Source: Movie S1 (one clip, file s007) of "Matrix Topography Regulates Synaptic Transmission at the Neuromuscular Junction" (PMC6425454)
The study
The authors grow mouse myotubes, from primary myoblasts or the C2C12 line, on Matrigel-coated polymer substrates that are flat or have grooves 200 or 1600 nm wide. They then add neurospheres of mouse cortical neural stem cells, coculture for about a week, and test the cultures.

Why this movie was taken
It belongs to the functional tests, in which glutamate (an excitatory neurotransmitter) or curare (which blocks acetylcholine receptors) is added to the culture during filming. Controls are myotubes without neural stem cells. The clip has no label; from file order it may be primary myotubes with neural cells on 1600 nm grooves, given curare, but cell type, groove width, drug and presence of neural cells are all unsure. Single panel, transmitted light on an inverted microscope, no fluorescent marker. Recorded at 30 frames per second; no printed clock or scale bar, and playback speed and time of drug addition are not given.

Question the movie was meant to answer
Do the myotubes contract, where in the field, and does the movement change during the recording?

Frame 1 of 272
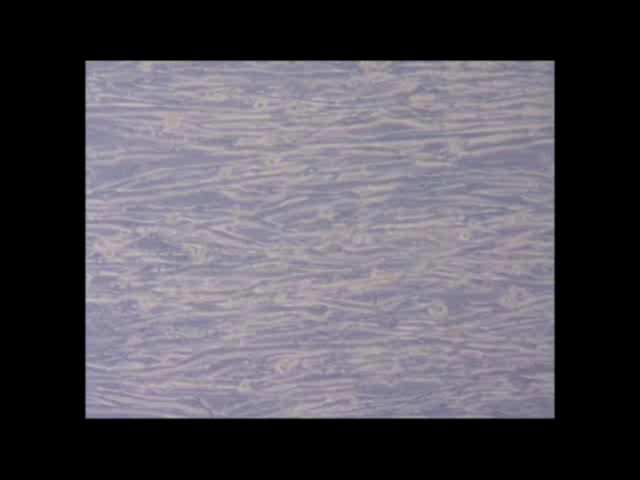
The culture is a sheet of skeletal myotubes, long multinucleate cells made by fusion of myoblasts. They lie almost parallel along one axis, as expected if they follow grooves through their adhesions, though the grooves themselves are not resolved. Some myotubes converge or cross at shallow angles around cell-poor gaps. The scattered round, bright-edged cells on and between them could be unfused myoblasts, dying or loosely attached cells, or neural cells; without a marker, neither neurons nor synapses can be identified.

In innervated muscle, acetylcholine from a nerve ending opens receptors on the muscle membrane. The resulting action potential triggers calcium release from the sarcoplasmic reticulum, and myosin pulls on actin to shorten the cell. Cultured myotubes can also twitch spontaneously without nerves, so movement alone would not prove innervation. Glutamate should act mainly by exciting neurons, whereas curare should stop twitches that depend on acetylcholine receptors but spare those the muscle generates itself.

At this moment the myotubes are elongated and mostly continuous across the field, so the sheet looks intact and structurally able to pull along a shared axis. One frame cannot show whether any are contracting, or whether a drug is already present; it gives the reference positions against which shortening can be judged.

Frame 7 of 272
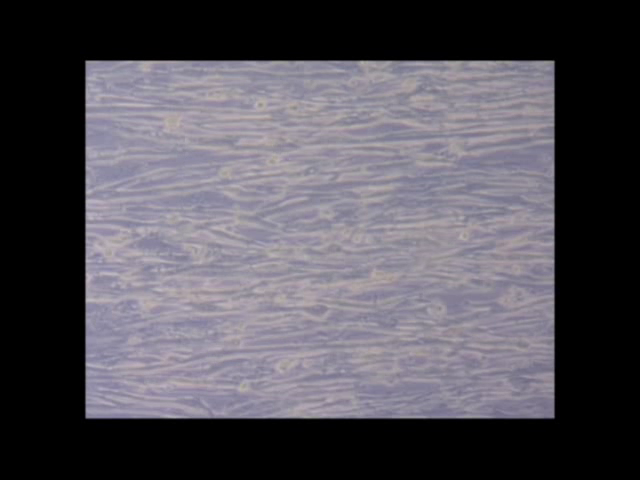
The myotubes appear to be at rest over this interval, with no shortening that I can resolve. Their ends, crossing points and the round cells attached to them keep their places, including around the cell-poor gaps, where a pull from one myotube should show most clearly. Cell outlines become crisper after the first frame, but that is the video compression settling and not a change in cell shape or tension.

If playback is real time, six frames cover about 0.2 s. A single twitch in cultured myotubes typically takes a few tenths of a second from calcium release to relaxation, so this window could catch the start of one but easily falls between two. The stillness therefore cannot tell a quiet pause from myotubes that are not being excited, or from receptors already blocked by curare. Very small contractions could also be missed at this image quality.

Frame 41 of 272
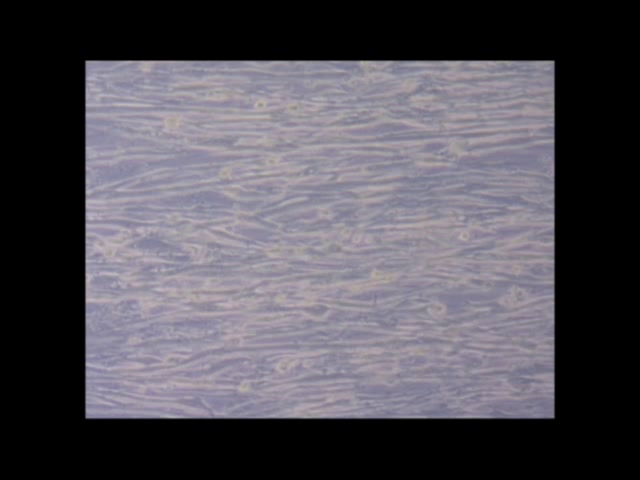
The myotubes stay at rest, with no shortening that I can resolve. The round cells beside the cell-poor gap keep their spacing, and the myotubes running past them are neither drawn along their axis nor sprung back. The small differences in outline are no larger than the flicker between neighbouring moments.

At real-time playback this adds about 1.1 s, longer than a typical single twitch, so the quiet is now more informative: it argues against strong, sheet-wide beating at one per second or faster. Slower rhythms, very brief twitches and weak local ones remain possible. A sustained contracture would also look still, but the long, slender myotubes, with no bunching or detachment, make relaxed muscle more likely.

The myotubes are probably not being driven to contract at this moment. Curare block, silent or absent neurons and immature contractile machinery would all look the same, and with no earlier activity seen, this is not evidence that a drug stopped it.

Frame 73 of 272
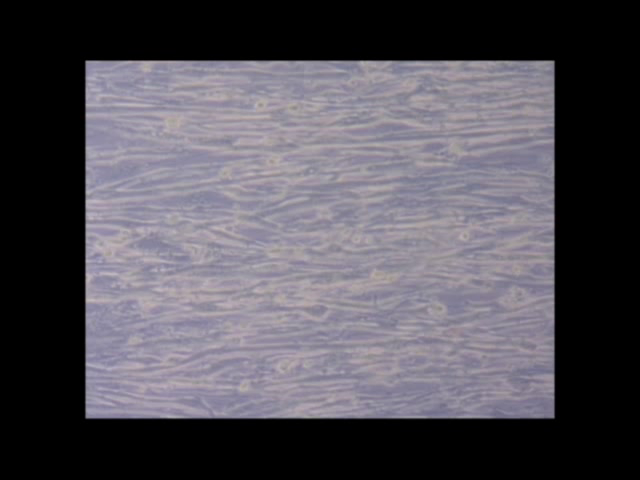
The myotubes remain at rest, with no resolvable twitch or lasting shortening. The small cluster of round cells over the middle of the sheet keeps its spacing, and the angled crossing beside it and the small cell-poor pocket below hold their shape. Faint changes in outline here come and go without a consistent direction along the myotubes, so they look like image flicker and not contraction.

At real-time playback the quiet now totals about 2.4 s, which makes regular, strong beating faster than about once every two seconds unlikely in this field. Sparse or weak local twitches are still possible. The myotubes also show no slow creep or recoil, so their attachments are probably under steady tension.

The loosely perched round cells are not jostled either, so there is no sign of liquid being added nearby during this interval. Whether curare was added earlier, or not yet, remains open.

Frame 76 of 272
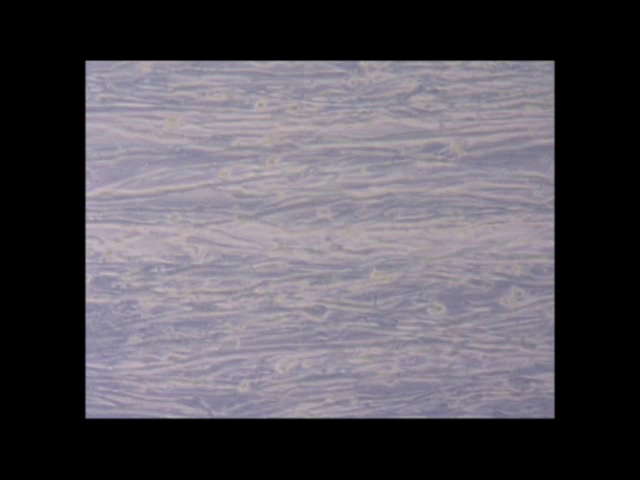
The myotubes show no convincing shortening over these three frames (about 0.1 s at real-time playback). What changes is the light and contrast: pale strips spread across the full width of the sheet, washing over myotubes and cell-poor gaps alike. Two round cells in the middle strip fade from view without any sign of being carried away. The slanted myotubes beside the large gap keep their course, and round cells outside the palest strips hold their positions. A contracting myotube should instead draw its own contour, and anything attached to it, along its length.

The culture therefore probably stays relaxed while its illumination changes, with uneven video updating giving the banded look. A moving fluid surface, as when a drug is pipetted in, could alter the light this way, but so could a lamp or exposure change, so this cannot be taken as the moment of addition. Small twitches inside the washed-out strips could be hidden.

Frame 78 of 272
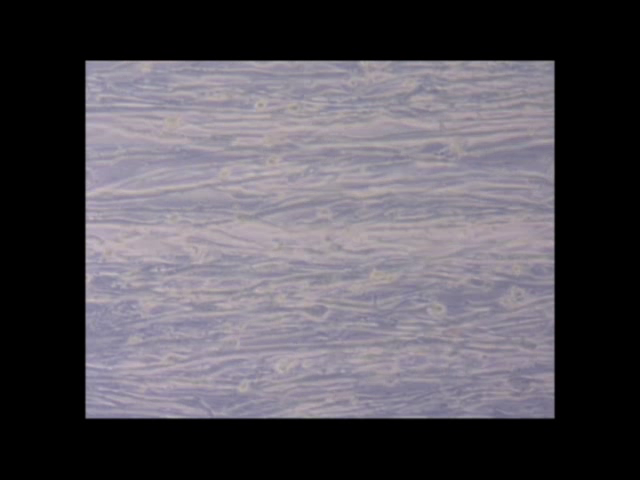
The myotubes show no resolvable shortening over these two frames, so they probably remain relaxed under the altered light. The myotubes bordering the small cell-poor pocket with its attached round cell keep their course, and neither the pocket nor the cell is drawn along the fibre axis. The pale strips stay where they were, while myotube outlines within the middle strip become slightly easier to follow without moving. This fits the idea that the strips come from illumination and video updating, and not from muscle activity.

At real-time playback this is only about 0.07 s, roughly the rising phase of a twitch in cultured muscle. A strong twitch already under way should have displaced some contours, but a weak or just-starting one could be missed in the low contrast. The interval is too short to show any drug effect, and does not settle whether the light change came from pipetting or from the lamp or camera.

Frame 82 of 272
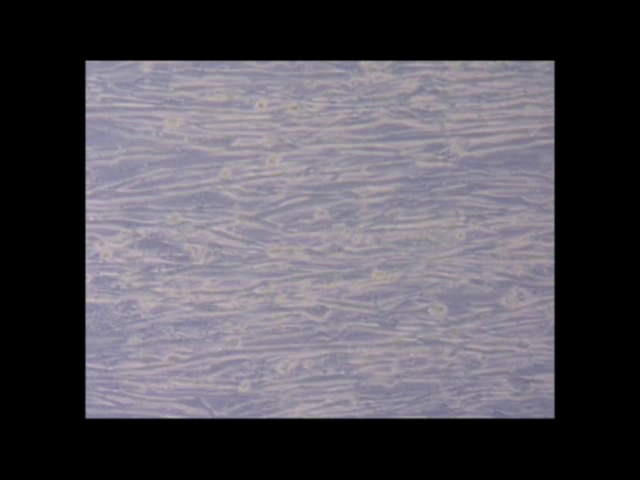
Some myotubes are probably just starting to be pulled as the washed-out period ends, although the sheet comes out of it intact. On the side that holds the large round cell and the rough-edged cluster, these landmarks have shifted very slightly along the fibre axis, away from the middle of the sheet, by only about a twentieth of the large round cell's width. The opposite side, with the paired round cells, barely changes. A pull that grows toward one side would fit muscle beginning to shorten just beyond the field, but a shift this small could also be left over from the image recovering.

As the pale strips clear, round cells and a cell-poor gap reappear within the middle strip, which supports the reading that they were hidden and not washed away. The round cell on the slanted upper myotubes stays where it was. The slanted myotubes beside the gap resolve as separate contours again, which is probably recovered contrast.

At real-time playback only about 0.13 s has passed. If the brief light change came from handling or drug addition, this would be the earliest sign of a response, but one small step is too little to establish it.

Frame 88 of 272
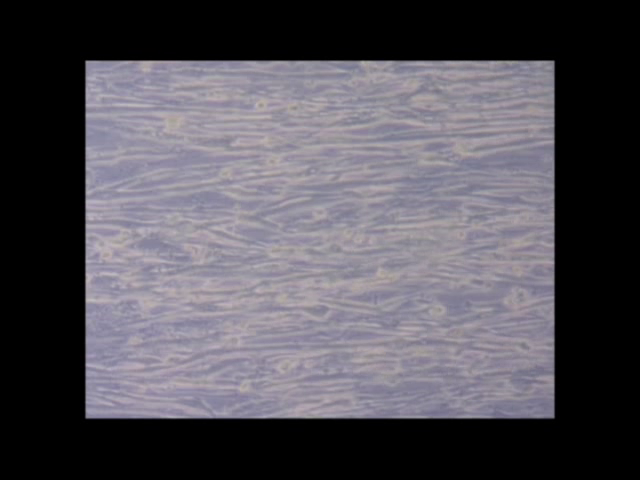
Myotubes on one side of the sheet are now being pulled along their axis, the first clear movement of the clip. On the side with the large round cell and rough-edged cluster, most contours slide away from the middle of the sheet, farthest near the edge of the field, where the lower myotubes with the hooked cell move by about an eighth of the large round cell's width. The middle moves less and the side with the paired round cells stays put. Such a gradient is what would appear if muscle just beyond the field shortened and stretched these myotubes passively. A sliding dish would carry both sides equally.

The change arrives as one step early in the interval, because the video refreshes cell positions only about every 0.2 s, so its true speed is hidden. At real-time playback it comes about 0.4 s after the light began to change. In cultured rat myotubes, action potentials travel at 150–200 cm/s and would cross such a field almost at once (PMC5095645), so the still far side suggests that not all of the sheet has been excited.

Liquid added to the dish could have triggered this, by carrying drug or by mechanical disturbance, but a spontaneous contraction would look the same. A start of movement is not what receptor block by curare should produce.

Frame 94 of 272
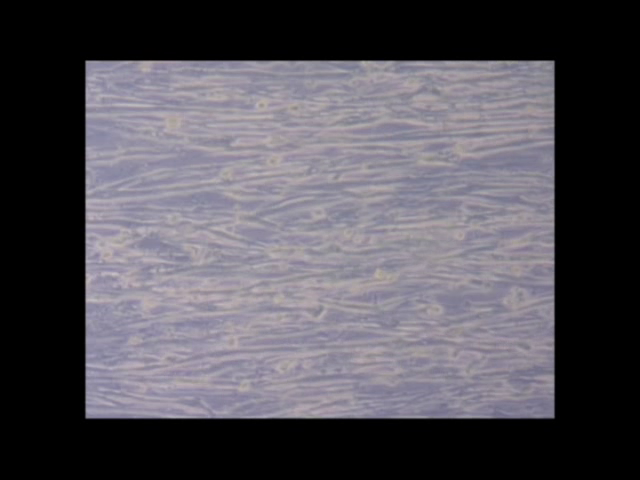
The myotubes within the field now appear to shorten themselves, because the direction of pull on one side of the sheet reverses. The large round cell and the lower myotubes with the hooked cell, which had been drawn away from the middle, swing back toward it, while several upper myotubes slide the other way, toward them. Contours converging from both sides are better explained by local shortening than by a moving dish. In the lower sheet the small cell-poor pocket turns from oval to angular as its centre is dragged along the fibre axis, by about a third of the large round cell's width. The paired-cell side still moves little.

Myosin is probably shortening some myotubes while mechanically linked neighbours are carried or stretched. The myotubes pulled earlier may have been passive then and be active now, so contraction may be entering the field from the cluster side. The video again shows this as one step, which hides the true speed.

The trigger cannot be told: nerve input, drug, mechanical disturbance and spontaneous firing all remain possible.

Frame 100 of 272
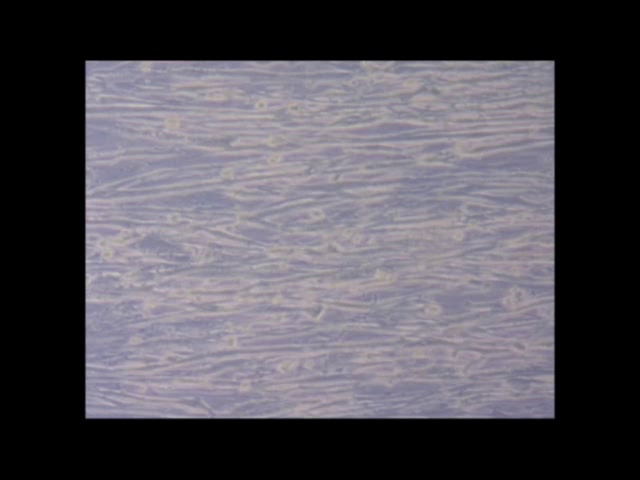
The contraction is still building and shows no sign of relaxing. The large round cell and the rough-edged cluster move farther toward the middle of the sheet, and a small round cell near the centre is dragged the same way. The pocket in the lower sheet keeps its new angular shape and does not reopen, as it should if the myotubes beside it had let go. Some myotubes on the paired-cell side now begin to move as well, so shortening involves more of the sheet than before.

Movement stays almost entirely along the fibre axis and differs between neighbouring bundles, as expected when separate myotubes shorten by different amounts while adhesions to the substrate hold their sides. The cluster is roughly back where it began, after being stretched outward, whereas the large round cell has passed its starting place by about a fifth of its own width.

At real-time playback the movement has now lasted about 0.6 s in one growing course. That is long for a single twitch and would fit repeated firing or slow, prolonged calcium release, but no calcium signal is recorded. What started it remains unknown.

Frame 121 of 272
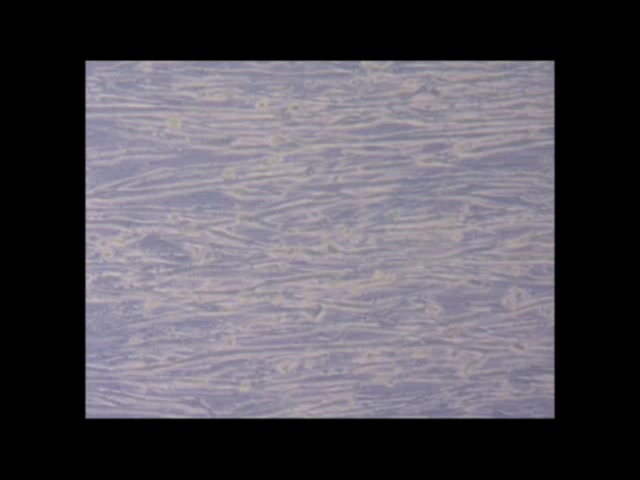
The contraction reaches its full extent early in this interval and is then held. The paired-cell side is finally drawn toward the middle, while the opposite side gives a last small movement to meet it, so the sheet has shortened toward its centre from both sides. The whole course takes about 0.8 s at real-time playback. After that, the large round cell, the angular pocket and the rough-edged cluster keep their new places, with no recoil beyond a slight easing.

In the middle of the sheet, one small round cell has been dragged by roughly two-thirds of its own width since before the movement. Its bright rim dims as it goes, probably because the myotubes under it thicken or tilt and carry it slightly out of focus.

Movement appeared on the cluster side first and on the paired-cell side last. That is far slower than an action potential could spread, so a drug front, disturbed liquid or one myotube tugging the next may have set the order. Holding the position means that the muscle is still generating tension, or that shortened cells slipped on their adhesions. It is a lasting shortening and not a completed twitch, and it is unlike the loss of movement expected from curare.

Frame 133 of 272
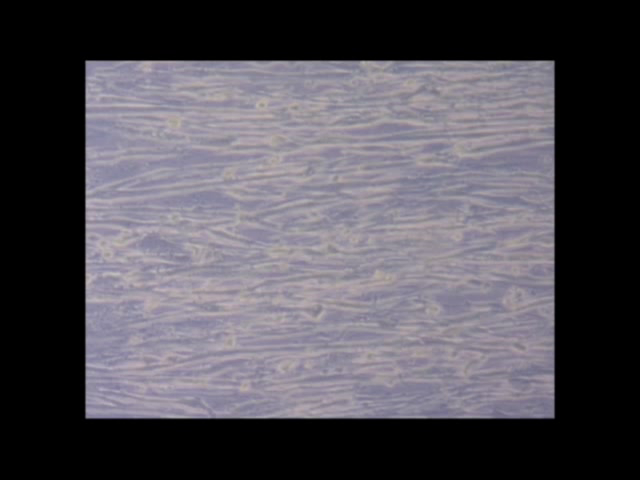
The myotubes hold their shortened arrangement without further movement. In the central sheet, the small bright cluster riding on one myotube and the round cell beside the cell-poor gap keep the places they were dragged to, and the pocket in the lower sheet stays angular. Contours sharpen and soften slightly without moving along the fibre axis, as image refresh would do. A very slight easing back, well under a tenth of the shift overall, is all the relaxation that can be measured.

At real-time playback the position has now been held for about 0.9 s. In skeletal muscle, membrane excitability recovers within milliseconds and most calcium is usually pumped back within a few tenths of a second, although immature myotubes can be slower. A single twitch should therefore have relaxed by now. Sustained excitation, prolonged calcium release or a mechanical slip of the attachments would each keep the cells displaced.

The stillness is thus the hold phase of a contraction and not rest. Transmitted light cannot show whether myosin is still pulling.

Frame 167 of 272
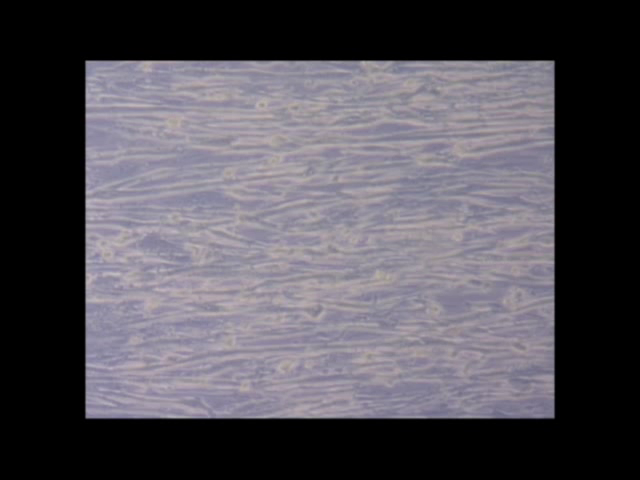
The myotubes still hold their shortened arrangement, with no recoil and no new contraction. The pocket in the lower sheet keeps its angular shape, the large round cell stays displaced toward the middle, and around the cell-poor gap with the rough-edged cell group the spacing does not change. Fine texture on the myotubes sharpens and softens without moving along the fibre axis, so it is image refresh.

At real-time playback this adds about 1.1 s, so the position has been held for about 2 s with more than four-fifths of the shift remaining. That is far too long for the plateau of one twitch. A contracture, in which calcium or cross-bridge activity stays high, is one explanation; slipped adhesions that let the cells settle at a new length are another. The slender myotubes have not torn or balled up, so any slip was small.

Only one movement has appeared in roughly 5.6 s, and no rhythm preceded it. Neither nerve drive nor receptor block can be judged from this, but curare block alone would not create and hold a shortening.

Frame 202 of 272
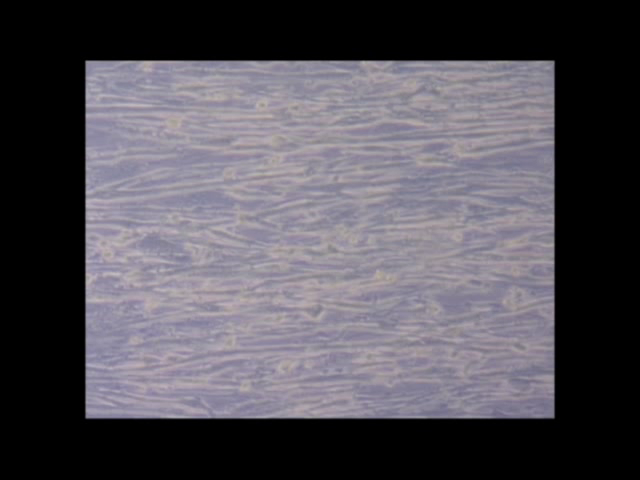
The myotubes keep holding their shortened arrangement, with no second contraction and no release. Along the gap between the large round cell and the rough-edged cluster, both keep their displaced positions, and the slanted myotube that borders the cluster is neither drawn in nor let out. Below them, the hooked cell and the dark body on a neighbouring myotube also hold their places. Bright rims on a few round cells fade or sharpen without the cells moving, so this is image refresh.

Late in the interval a small dark body appears to slide along the slanted myotube beside the cluster, by more than the large round cell's width, while the muscle under it does not move. It is probably a loose cell or fragment carried by liquid, a reminder that the medium above the cells may be flowing.

At real-time playback the position has been held for about 3.2 s. A hold this long without fading favours sustained contraction or a new mechanical set over slow relaxation. The cells make no rhythmic movement either, which a maintained contraction could mask.

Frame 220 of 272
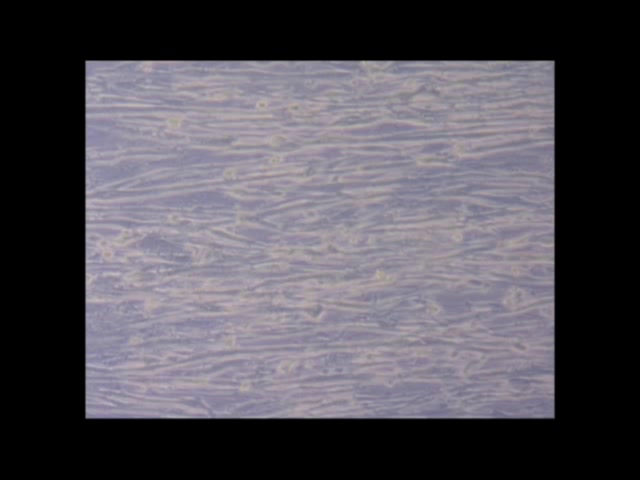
The myotubes stay in their shortened arrangement, with no new contraction. Around the cell-poor gap bordered by paired round cells on one side and the rough-edged group on the other, both borders keep their distance, and the myotubes that converge beyond it hold their angle. In the small bright cluster riding on the central myotubes, one cell fades while its neighbour stays in place, so this is more likely image refresh than movement or detachment.

At real-time playback this adds 0.6 s, so the shortened state has lasted about 3.8 s with about nine-tenths of its full extent still present. The displacement is not fading, which argues against very slow relaxation. If anything, some myotubes creep slightly farther in the same direction, by a small fraction of a cell width.

Maintained tension would fit this best if calcium is still raised, as in a contracture, but slipped adhesions would also leave the cells displaced. Silent nerves, receptor block or a drug that is still acting cannot be separated here.

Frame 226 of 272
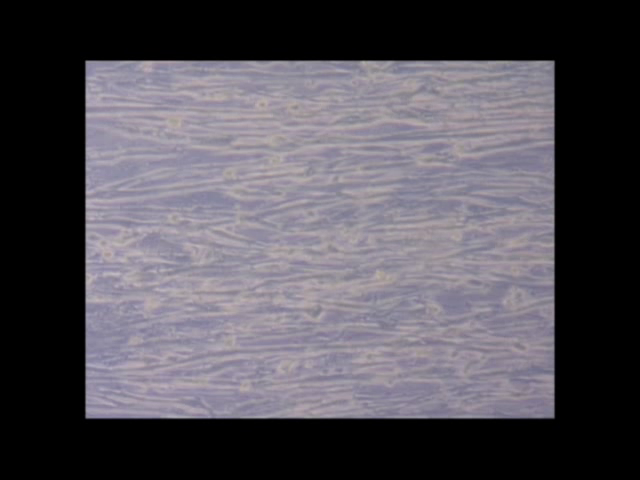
The myotubes keep their shortened arrangement while the light reaching them changes again, mildly. Around the cell-poor gap bordered by the paired round cells and the rough-edged group, both borders keep their distance, and the slanted myotubes nearby carry their attached round cell without any shift along the fibre axis. Cell-poor spaces and the myotubes beside them turn paler together in some strips of the sheet and slightly darker in others. Contraction would instead move contours or thicken particular cells, so this is more likely a change in illumination or exposure.

It resembles a weaker version of the earlier pale-strip episode, after which the sheet began to move within about 0.2–0.4 s at real-time playback. A disturbed fluid surface, from handling or drug addition, could explain both, but so could the lamp or camera. The change appears only in the last frame of this interval, so a delayed response cannot yet be excluded, and the lower contrast could hide a weak twitch.

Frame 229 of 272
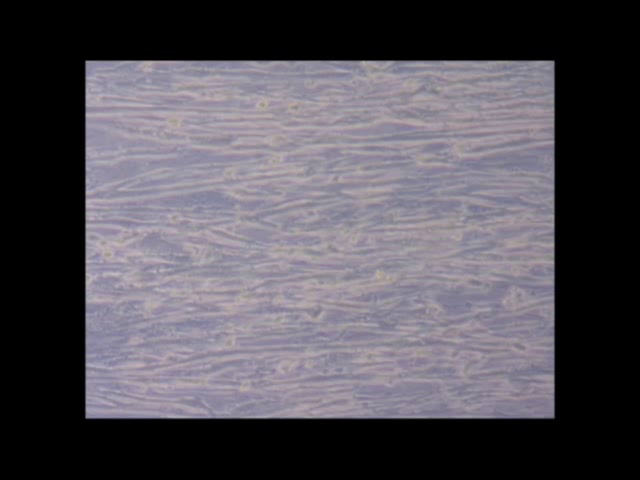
The myotubes hold their shortened arrangement and do not move over these three frames, while the light on them stays altered. The forked pair of slanted myotubes keeps its branch angle, and the round cell riding on it holds its place, as do the round cell beyond the neighbouring cell-poor gap and the pair near the rounded pocket. A pull on the fork should have carried its attached cell along the fibre axis. Fine contours soften very slightly in place, and overall brightness is steady, which points to illumination or video updating.

At real-time playback this adds only 0.1 s after the light began to shift. After the stronger optical change, the first small displacement appeared at about 0.2 s and the clear pull at about 0.4 s, so a similar response would not be due yet. The quiet therefore tests neither a mechanical trigger nor a drug effect.

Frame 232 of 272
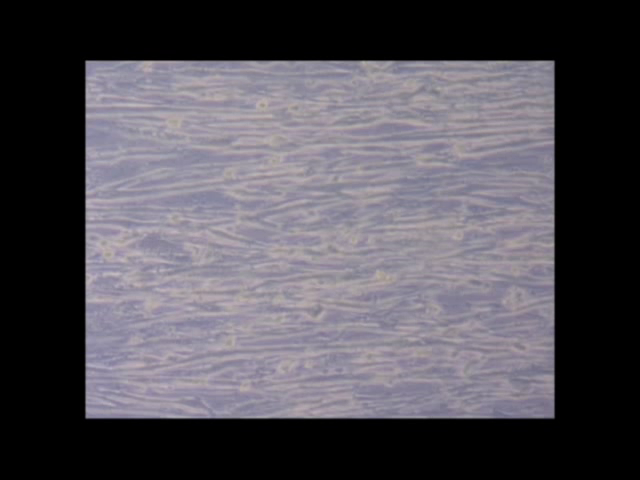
The myotubes show no new shortening over these three frames, so the sheet keeps its shortened arrangement as the light on it evens out. Across the cell-poor gap, the paired round cells and the rough-edged group keep their distance. The single round cell on the myotubes above and the forked pair beyond it also hold their places along the fibre axis. In the central sheet, several round cells regain their rims where they already lay, while strips that had paled darken and strips that had darkened brighten, over myotubes and bare spaces alike. This supports the reading of an optical change and not a contraction.

At real-time playback the light began to shift about 0.2 s ago. After the stronger change, only a very small displacement had appeared by this time, so the comparison is not yet decisive. If the sheet is already contracted, it may also have little shortening left to give, which would weaken this as a test of a trigger.

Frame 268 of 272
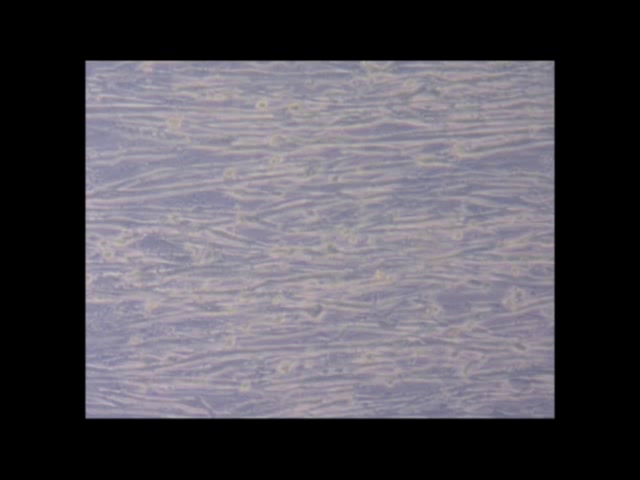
The myotubes hold their shortened arrangement through the recovery from the light change, with no new contraction and no release. The small bright cluster riding on the central myotubes, the round cell beside the cell-poor gap and the rough-edged group across it keep their spacing, and the hooked cell below neither shifts nor straightens. A few round cells lose or regain their rims in place, which fits image refresh.

At real-time playback this adds 1.2 s, making about 1.4 s since the light began to shift. The earlier movement was clear within about 0.4 s of the stronger optical change and complete within 1 s, so a similar response should have appeared by now. Its absence weakens the idea that any such disturbance triggers contraction, although this one was milder and the sheet was already shortened.

Over nearly 9 s, the sheet has made one movement, a shortening that built over about 0.8 s and has been held for about 5.4 s. A lasting hold with no earlier activity looks more like a contracture or a mechanical set than like curare silencing active muscle.

